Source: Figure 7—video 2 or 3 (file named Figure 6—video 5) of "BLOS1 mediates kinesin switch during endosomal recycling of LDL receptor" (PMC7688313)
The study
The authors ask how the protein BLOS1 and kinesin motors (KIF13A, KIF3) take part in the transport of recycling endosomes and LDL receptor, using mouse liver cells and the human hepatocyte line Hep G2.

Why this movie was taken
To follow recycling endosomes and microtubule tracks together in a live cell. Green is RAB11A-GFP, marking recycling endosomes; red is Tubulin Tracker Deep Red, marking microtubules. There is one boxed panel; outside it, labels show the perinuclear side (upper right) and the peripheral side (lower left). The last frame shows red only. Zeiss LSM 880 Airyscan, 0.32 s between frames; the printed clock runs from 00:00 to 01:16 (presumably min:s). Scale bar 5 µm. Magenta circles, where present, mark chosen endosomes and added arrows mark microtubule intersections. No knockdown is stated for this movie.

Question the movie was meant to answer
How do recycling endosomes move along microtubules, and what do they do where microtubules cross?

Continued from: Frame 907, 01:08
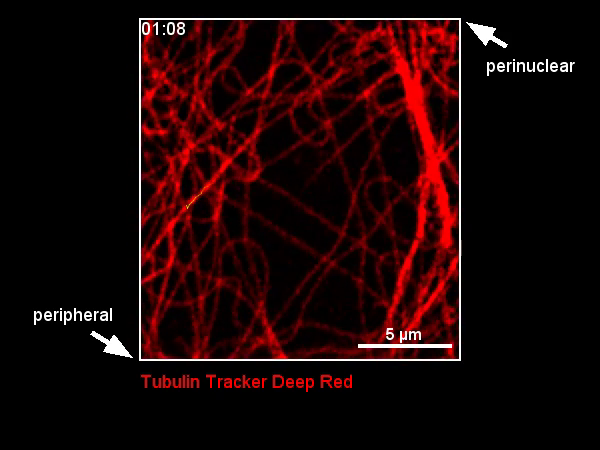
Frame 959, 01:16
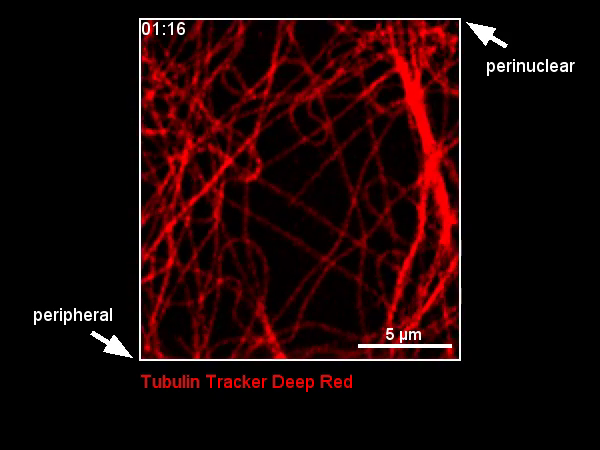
The microtubule network is still growing in places, so the set of crossings that a RAB11A carrier meets can change within seconds. The single filament lengthening from the perinuclear side across the central gap now speeds up: between 01:08 and about 01:15 it advances roughly 1 µm toward the periphery, reaches the long straight microtubule that crosses the gap and stays there to 01:16, probably forming a new junction. That is roughly 0.15–0.2 µm/s, within the range known for plus-end growth in other mammalian cells. If this is growth, the plus end of this filament points outward, as the kinesin interpretation requires, though sliding or the tip coming into focus could look similar. The taxane-based probe has evidently not frozen every filament.

The hooked filament at the old node keeps its shape, and the thick track persists beyond the point where the second carrier's trajectory ended. That carrier's fate remains unresolved. Most tracks outlast the pauses, so motor engagement remains the likelier control.

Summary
RAB11A recycling endosomes, which return receptors such as LDLR to the plasma membrane, travel along microtubules in short runs broken by stalls. Most RAB11A structures stay roughly in place, and two tracked carriers move outward. The first leaves an elongated endosome group at about 00:05, halts for about a second before one crossing, waits at another until about 00:22, then moves outward until tracking ends near 00:40. The second leaves the perinuclear bundle at about 00:12 and runs at up to about 1 µm/s. It reaches a dense microtubule node at 00:36 and stays about 13 s. Its front then leaves sideways, pauses at a thick filament (00:54–00:59) and follows it outward, drawing the rest of the tubule out of the node by about 01:01; tracking stops near 01:07. An unmarked tubule slides at about 0.5 µm/s through both of the first carrier's crossings without stopping and overtakes it (00:19–00:33). Other unmarked carriers appear to move inward, so transport is probably bidirectional. The tracks-only replay shows most filaments outlasting the pauses, which favours changing motor engagement as the control. Kinesin pulling outward and dynein inward fit other work, but no motor is labelled here.

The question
Partly answered. RAB11A endosomes move along microtubules in fast runs, creeps and stalls. At crossings they pass straight through (the unmarked tubule), pause and continue on the same filament (second carrier, about 00:16), pause for many seconds (first carrier's second crossing; node, 00:36–00:49), or switch tracks (second carrier, 00:50–01:03; probably an unmarked peripheral carrier, about 00:53). One crossing held a carrier for 9 s yet let the tubule through, so a crossing alone does not decide the outcome. Passing, pausing, switching and reversing are also known for endolysosomes (PMC5482975). Neither tracked carrier makes a sustained reversal here, which fits the study's movie of passage after pausing; a companion recording is captioned as showing reversals. The first carrier also stalls where no crossing is resolved (00:32–00:36). So few carriers cannot give frequencies. Without motor labels or a knockdown, the movie cannot separate tug-of-war from steric blocking, or test BLOS1, KIF13A or KIF3.

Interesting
1. The first carrier speeds up when the tubule reaches it (about 00:24–00:25) and stalls as the tubule's rear passes (about 00:32). It may borrow motors or be briefly tethered. The timing is clear, but it is one case and could be chance. Two-colour labelling of separate endosome populations, looking for many such encounters, would test this.

2. A filament absent from the central gap at 00:00 extends across it from about 00:35, roughly 3.5 µm in all, and meets a straight microtubule by about 01:15. Growth may create new crossings and would place its plus end outward. Confidence is moderate, because sliding or focus change could look similar. EB1 imaging with RAB11A would test this and map track polarity.

3. Many RAB11A endosomes sit in gaps without resolvable microtubules and barely move. Actin, perhaps with myosin V, may hold them. Their position is fairly clear; the tether is a guess. Volumetric imaging with an actin label, then actin or myosin V inhibition, would test it.

